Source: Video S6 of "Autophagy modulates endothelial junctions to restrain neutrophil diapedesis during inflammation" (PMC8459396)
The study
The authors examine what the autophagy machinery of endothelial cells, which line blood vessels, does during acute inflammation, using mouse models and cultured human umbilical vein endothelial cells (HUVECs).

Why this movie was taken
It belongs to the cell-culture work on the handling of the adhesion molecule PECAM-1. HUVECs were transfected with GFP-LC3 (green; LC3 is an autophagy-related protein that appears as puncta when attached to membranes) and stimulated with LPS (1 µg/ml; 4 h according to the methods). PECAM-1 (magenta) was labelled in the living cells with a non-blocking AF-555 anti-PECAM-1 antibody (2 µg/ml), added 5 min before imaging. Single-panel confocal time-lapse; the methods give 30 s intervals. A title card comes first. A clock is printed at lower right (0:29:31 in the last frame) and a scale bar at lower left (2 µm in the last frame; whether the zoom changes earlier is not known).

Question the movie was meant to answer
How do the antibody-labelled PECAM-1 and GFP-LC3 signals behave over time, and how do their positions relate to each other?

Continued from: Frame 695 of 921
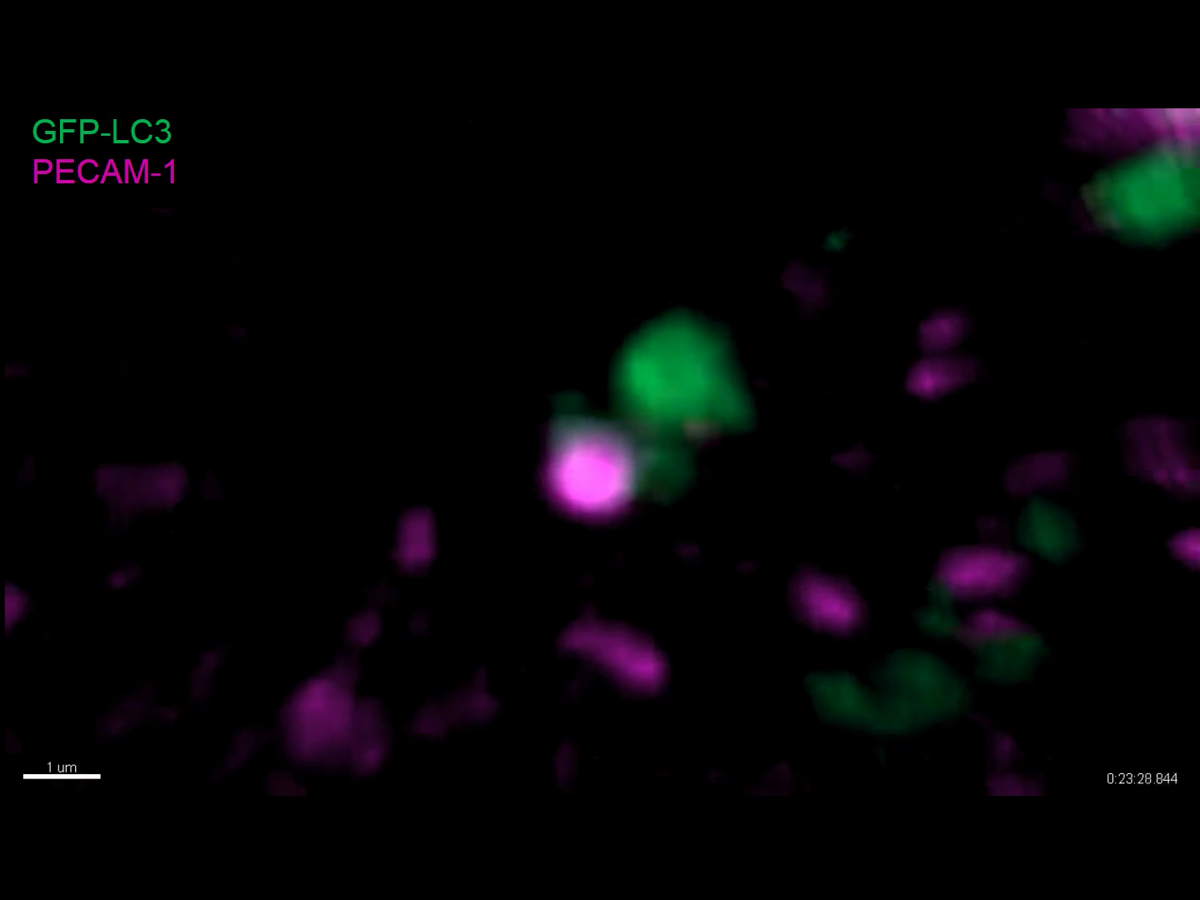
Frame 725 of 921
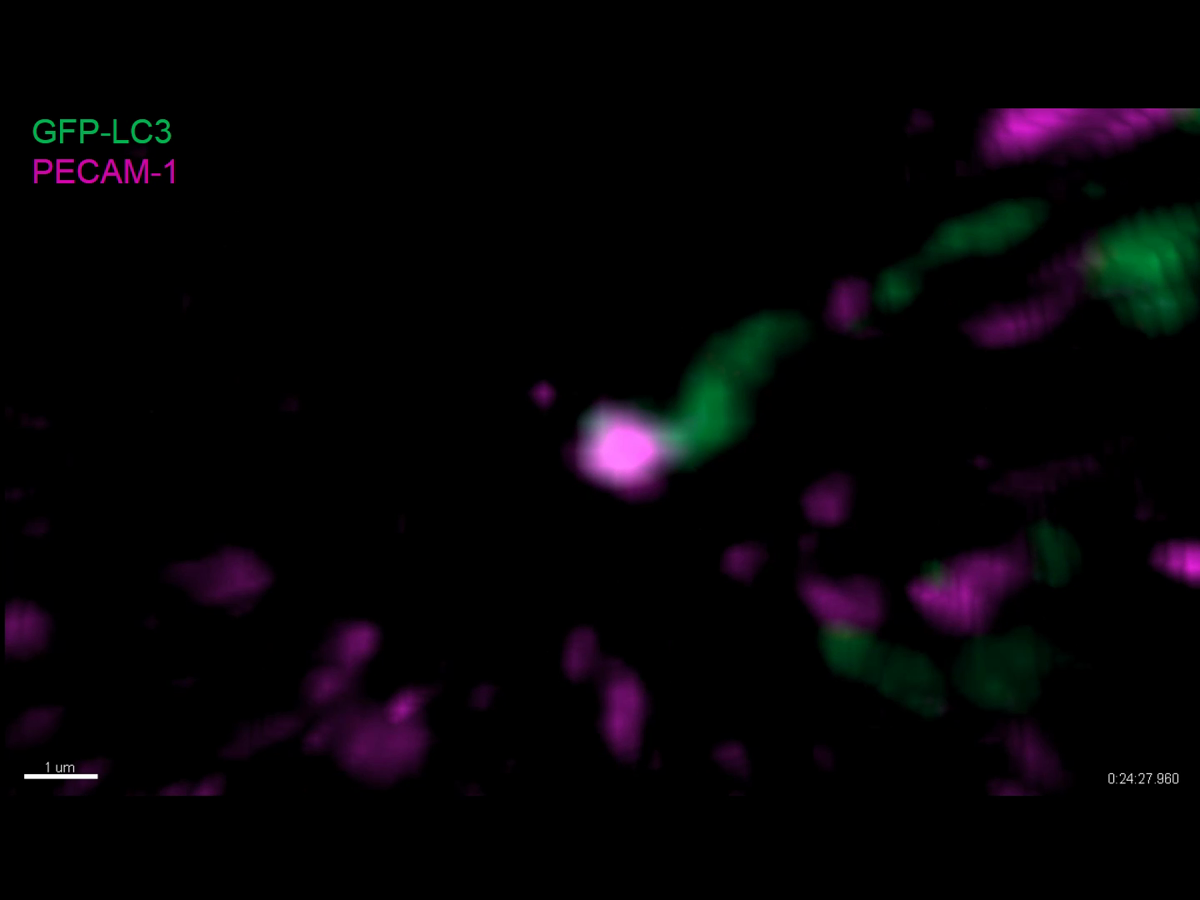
The large LC3 body abruptly reshapes into a beaded tubule while its near end stays with the bright PECAM-1 carrier. In the first of two steps, LC3 signal reaches about 6 µm from the carrier's side toward the LC3 body near the upper junction, and the former sphere shrinks to a bead. This argues strongly against a solid aggregate: motor pulling along a microtubule could draw out deformable membrane this fast, although vesicles lining up would look similar.

In the second step the strand separates into two pieces about 2.5 µm long, roughly 1 µm apart. A PECAM-1 punctum lies in the gap, where faint PECAM-1 had overlapped the intact strand. Fission is plausible, but a thin link could be undetected and the punctum's role is unknown.

The near piece now meets the carrier through a pale zone of overlap. With contact surviving this remodelling, tethering becomes more likely than chance proximity. The carrier stays bright, becoming only slightly irregular, so engulfment is not shown.

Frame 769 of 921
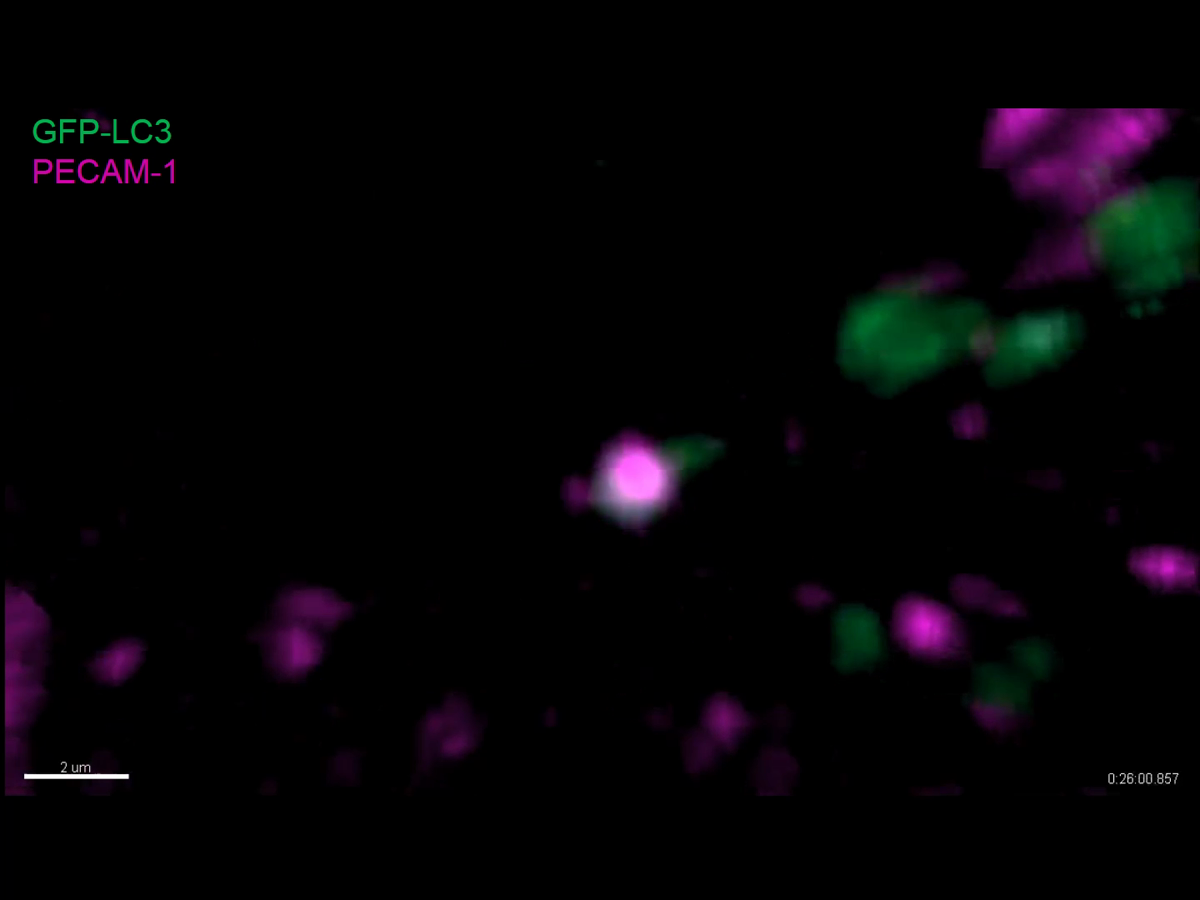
The large LC3-bearing structure retreats toward the upper junction, but a small LC3 piece stays with the bright PECAM-1 carrier. In the first of three abrupt steps, the beaded strand gathers into a ragged body. Its two pieces look connected again, weakening my suggestion of fission between them, and only faint signal links the body to the carrier. In the second, a smooth LC3 rod about 2.6 µm long lies clear of the carrier, which keeps an LC3 lobe. By the third, the rod has rounded to about 1.5 µm and the lobe has tapered to a spike. Contact followed by scission of a strongly held fragment would fit, although local LC3 recruitment or a separate vesicle could look the same.

Pale overlap then forms a crescent on the carrier's opposite flank, making multiple LC3 patches more plausible than full enclosure. LC3 over the carrier itself is about the same after the retreat as it was while the large structure was attached, so the contact seems to have left little behind beyond the lobe. The carrier's PECAM-1 stays bright and compact.

At the dim LC3 cluster, a PECAM-1 body overlaps LC3 along one edge after the second step, then loses it, showing how brief some associations are.

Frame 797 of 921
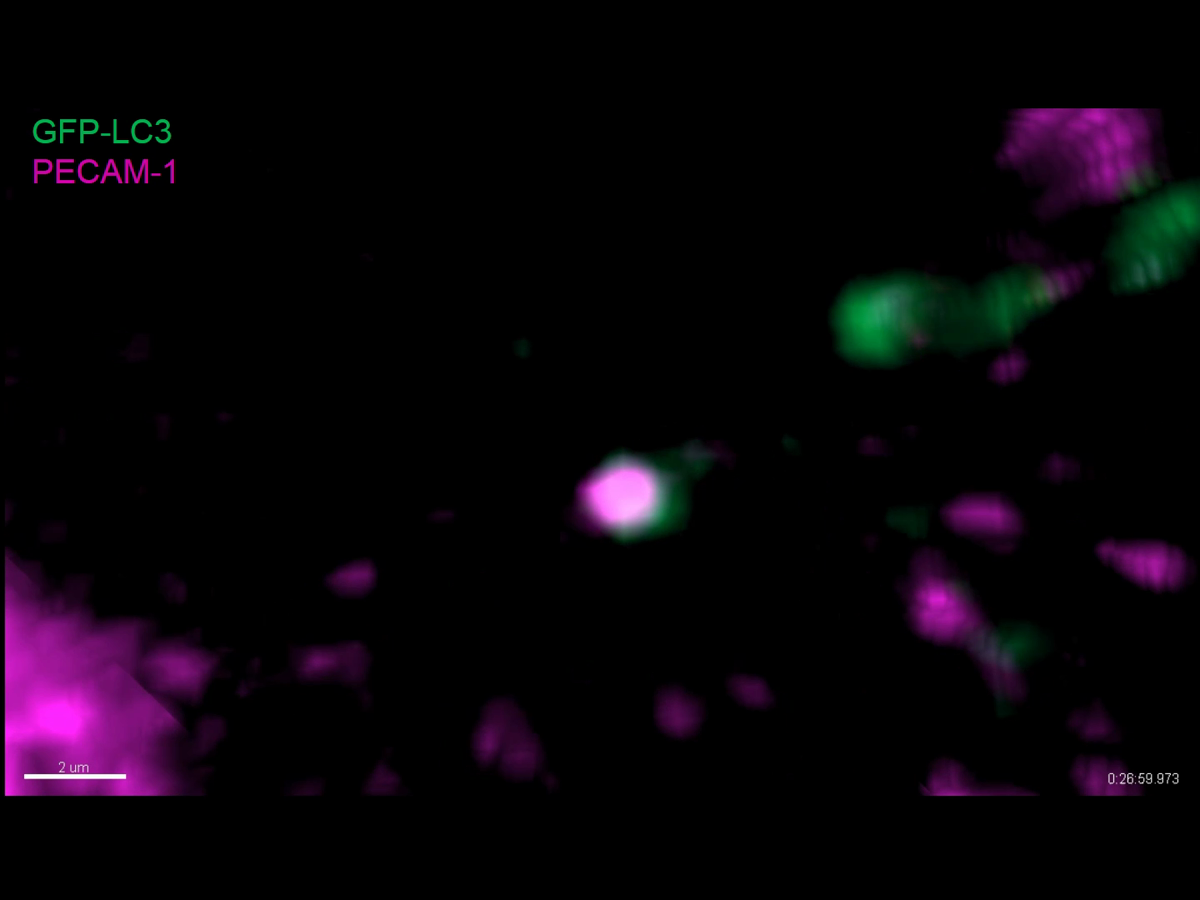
The bright PECAM-1 carrier acquires a broader LC3-bearing cap. In the first of two abrupt steps, the spike gives way to an LC3 crescent on the flank facing the large LC3 body, with pale overlap along its inner edge, while the carrier tapers on the opposite side. After the second, LC3 borders the upper and lower flanks too, leaving a thin beaded tail. LC3 over the carrier rises by about a third, and the large LC3 body remains about 3.4 µm away, so continued contact is not needed: spreading of the retained fragment or local LC3 conjugation onto the carrier would fit. The far side remains only weakly covered, so this supports partial wrapping or coating, not enclosure.

The large LC3 body joins its neighbour in a dumbbell about 3.4 µm long, suggesting tethering or fusion, with faint PECAM-1 between them. At the dim LC3 cluster, a stretched PECAM-1 body meets LC3 again, so these contacts recur.

A broad PECAM-1 sheet advances by about 2 µm at the opposite edge, probably cell-overlap membrane spreading or entering focus.

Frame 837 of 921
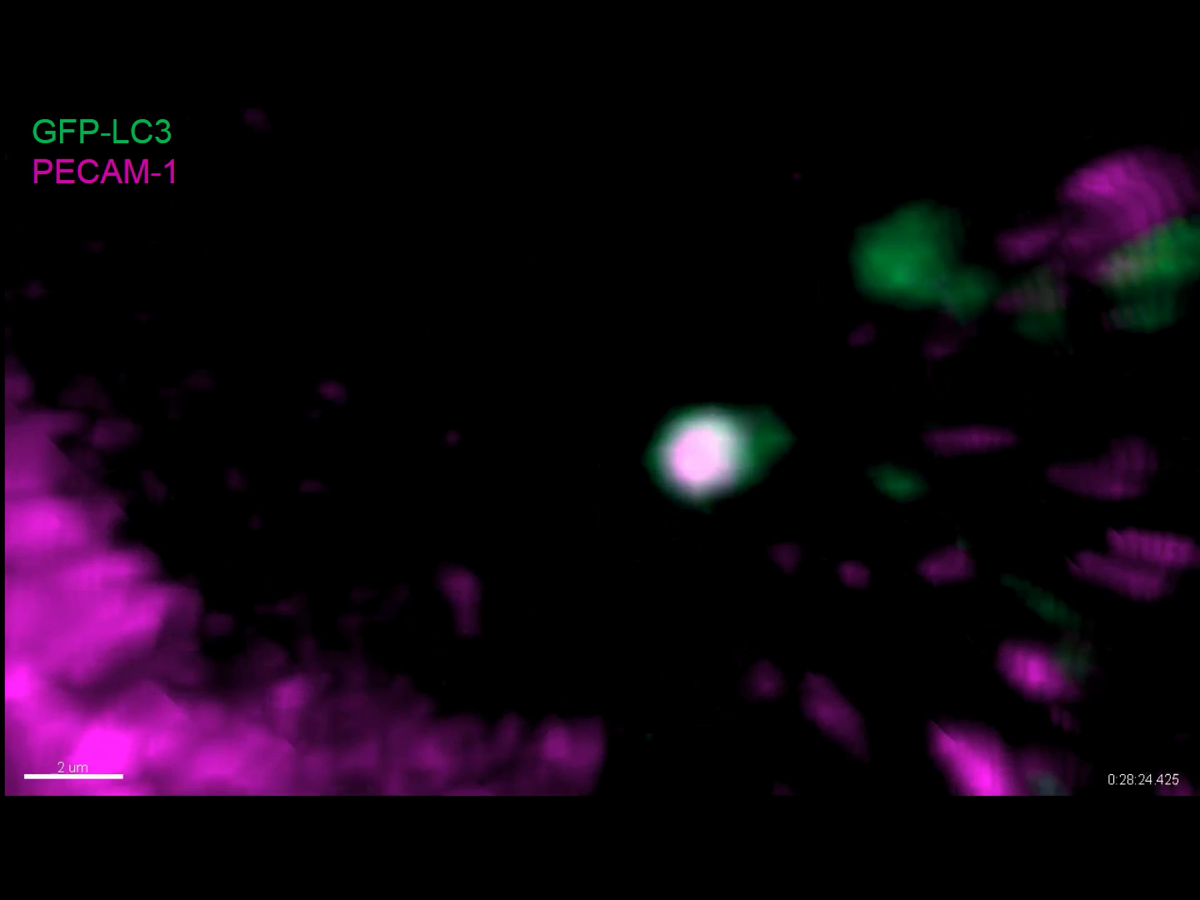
The bright PECAM-1 carrier now acquires LC3 almost all the way around, going from a one-sided cap to a near-continuous rim. Over three abrupt steps, the LC3 patch thickens on the flank toward the large LC3 body, spreads into a lower lobe and a side projection, then borders the formerly bare far side too. A pale zone of overlap surrounds a PECAM-1-rich core. This makes a broad LC3 coat much more likely than a single adjoining vesicle; direct conjugation onto an endosome or an autophagosome closing around it would both fit. Sealing in depth remains unproven, and the persistent PECAM-1 signal gives no evidence of degradation.

The large LC3 body separates from its neighbour, briefly showing a dim centre, then reconnects and compacts with a side lobe. That favours reversible tethering over the fusion I suggested, and a vesicle over an aggregate.

The PECAM-1 sheet keeps advancing, but its straight cut edges suggest membrane crossing the imaged volume's boundary, so true spreading is uncertain.

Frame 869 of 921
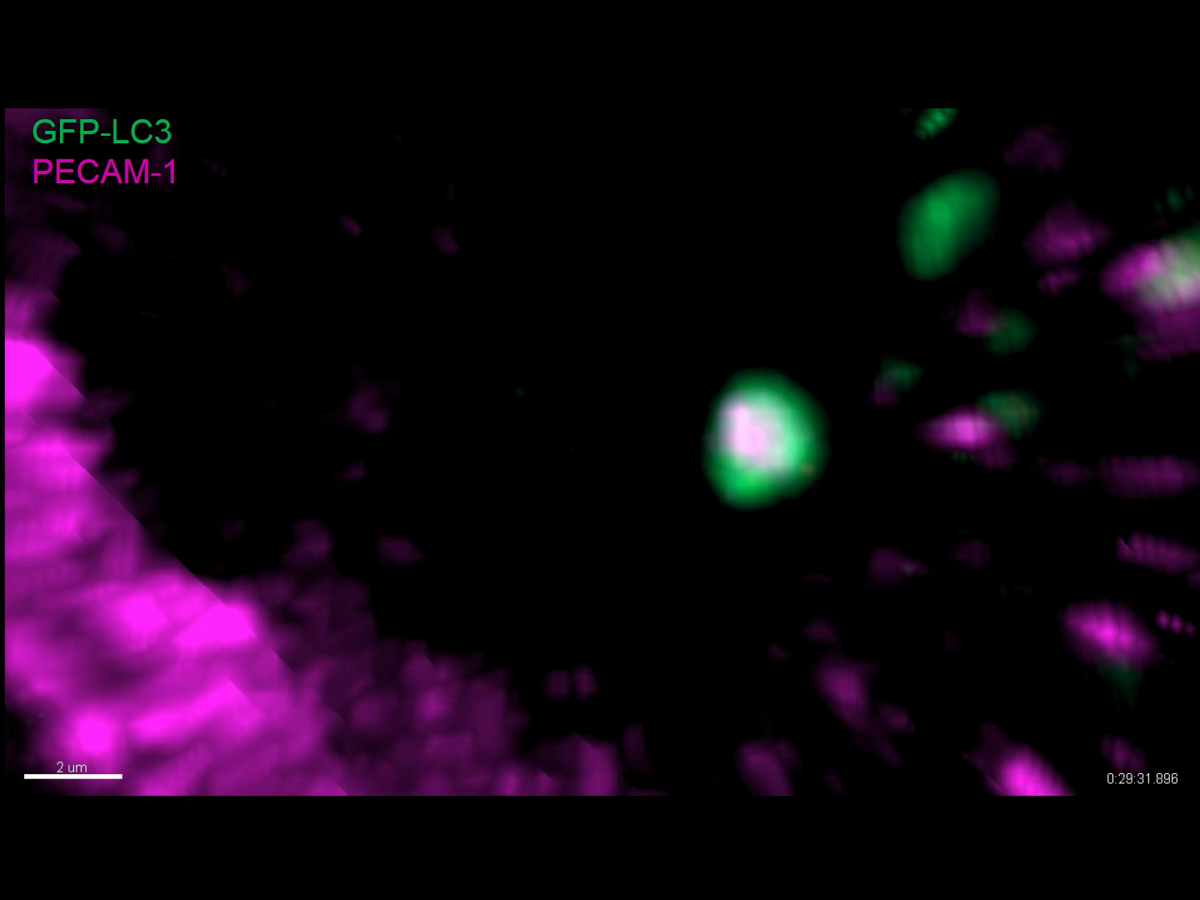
The bright PECAM-1 carrier now sits inside a larger, thicker LC3-bearing compartment. Over three abrupt steps the LC3 rim first puts out a second projection opposite the existing one, then loses both as it becomes a smooth, continuous oval, and finally widens to about 2.1 by 1.8 µm. The projections may have been attached vesicles or membrane that was taken into the coat. LC3 signal over the carrier rises by more than a quarter in the first two steps, then levels off as the compartment widens.

PECAM-1 stays bright and its core keeps nearly the same size, about 1 µm, but it ends off-centre, with the thickest LC3 on one side. That fits cargo within a wider LC3 compartment better than a uniform coat on an endosome, though adjoining LC3 vesicles could look similar. Sealing in depth and degradation remain unproven.

The large LC3 body stays 2.4-3 µm away, edge to edge, so the coat grew without renewed contact, and it does not lose a matching amount of LC3. Recruitment from the cytosol or from small vesicles is therefore more likely than transfer from that body. Nearby, small PECAM-1 bodies abut dim LC3 bodies, but these pairs are too new to call persistent.

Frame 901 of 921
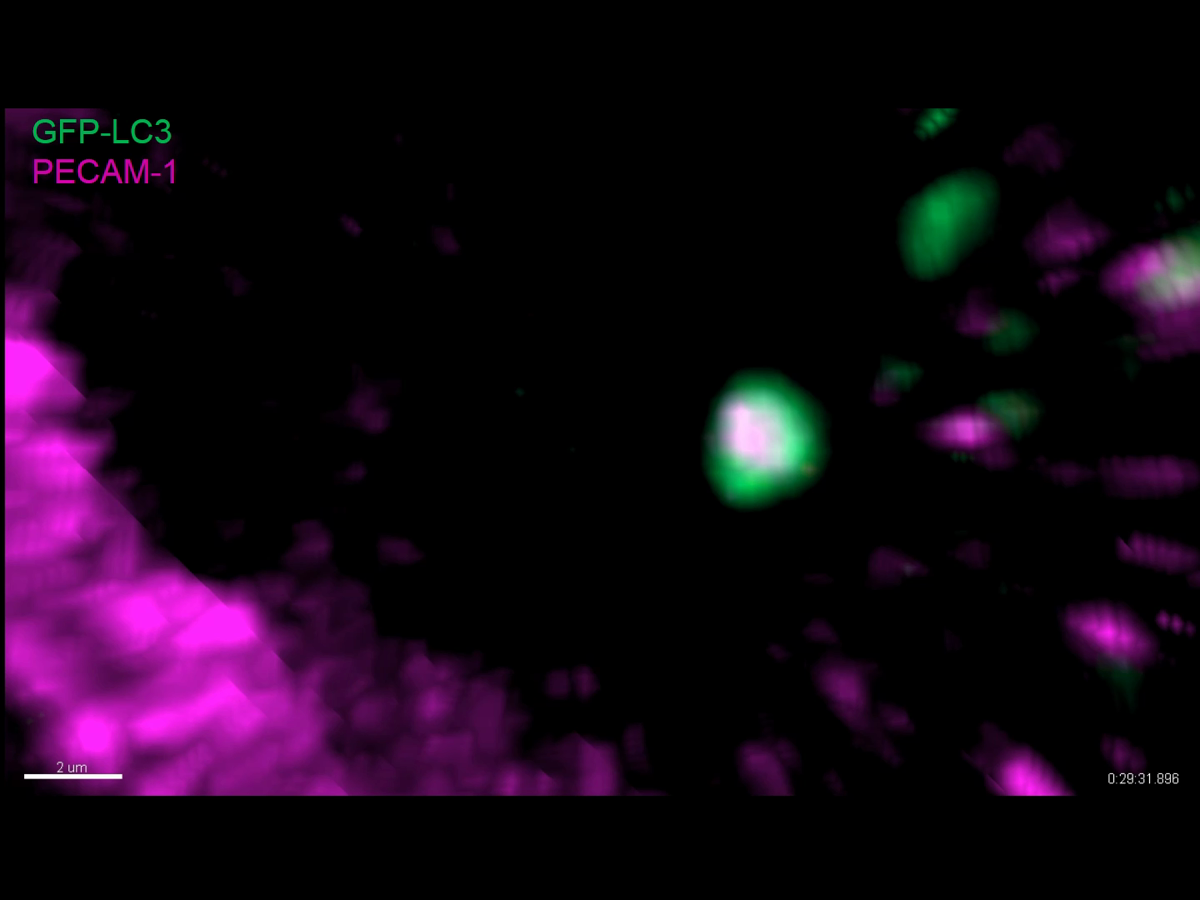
The endothelial cell shows no new activity here: the clock holds at 29 min 31 s, so this is a held final time point, and the unchanged picture is not evidence that the PECAM-1 compartment has become stable. The movie therefore ends with the bright PECAM-1 body off-centre inside a broad LC3-bearing rim, and with the large LC3 body still apart from it.

The rim's final width continues a gradual growth over the preceding steps, so a broad LC3 compartment is well supported; only its lopsided shape rests mainly on this one time point and stays provisional. Of the other PECAM-1 puncta in view, about nine in ten carry no clear LC3, so extensive association involves only a small part of the labelled pool. An autophagosome enclosing a PECAM-1 carrier and LC3 conjugated onto a PECAM-1 endosome both remain possible. The bright PECAM-1 signal does not settle the cargo's fate, because the antibody's dye could outlast the protein it marks.

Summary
Endothelial cells hold PECAM-1 at their junctions and in a recycling pool beneath them; LC3 becomes punctate when conjugated to membranes. By protocol, these cells were LPS-inflamed. At the clock's 9 min 29 s, most PECAM-1 lay at borders, and only about one in ten of the separate puncta carried clear LC3. Many contacts were local and brief, including a carrier meeting the central LC3 body at 12:30. One small LC3 body gained about sixfold in total LC3 by 15:30. The brightest PECAM-1 carrier, LC3-free until about 12:00, gained LC3 gradually while still apart from that body. The two drew within 1 µm by 17:34 and met near 21:35. LC3 over the carrier then stayed level through contact and through the body's reshaping into a beaded strand at 23:33. After the body retreated near 25:00, LC3 over the carrier rose almost threefold: a one-sided cap at 26:05, a near-continuous rim at 28:03, and a compartment about 2.1 by 1.8 µm around still-bright PECAM-1 at 29:31. The figures suggest recruitment onto the carrier more than transfer by contact.

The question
The movie answers this partly. PECAM-1 and LC3 begin mostly separate; their bodies move in short, reversible steps, and many contacts are transient (frames 381-409, 769). One PECAM-1 carrier progresses from LC3-free (351) through a faint LC3 signal (409-527), an almost even thin signal (611), contact with a large LC3 body (667-725) and a cap (797) to a near-continuous rim (837-901). This clearly supports close co-localisation for that carrier, but about nine in ten other puncta carry no clear LC3, early or late. Depth overlap, 30 s sampling and the close-up on one region limit generalisation. The scale-bar label is rounded: late in the movie the bar marked 2 µm spans about 1.5 µm. Sealing, degradation, recycling and dependence on LPS are not shown, and LC3 signal alone cannot distinguish an autophagosome from an LC3-coated endosome.

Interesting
First, LC3 builds on the PECAM-1 carrier in two phases, before contact (about 12:30-21:00) and after the large LC3 body retreats (26:00-29:00), with no clear rise during contact, and the late gain is not matched by loss from that body. LC3 is probably conjugated in place or brought by small vesicles, though contact might still have primed the carrier. I am fairly sure of the sequence, not the mechanism. In other cells LC3 conjugation to single membranes needs the WD40 domain of ATG16L1, but not ATG13 or FIP200 (PMC5813257), so compare those losses and use correlative electron microscopy to count membranes.

Second, the LC3 sphere becomes a strand about 6 µm long within one 30 s step, then gathers again (695-769). Motors may pull deformable membrane along microtubules. I am confident of the reshaping, less so of continuity. Image every second with labelled microtubules, then add nocodazole or inhibit kinesin or dynein.

Third, one bright carrier gains the rim while most PECAM-1 puncta do not. Cargo load, ubiquitin or endosome damage could mark it; selectivity is tentative from one example. Quantify many carriers with ubiquitin, galectin-3, Rab7 and LAMP1 markers, using Fab fragments to test whether antibody crosslinking causes it.

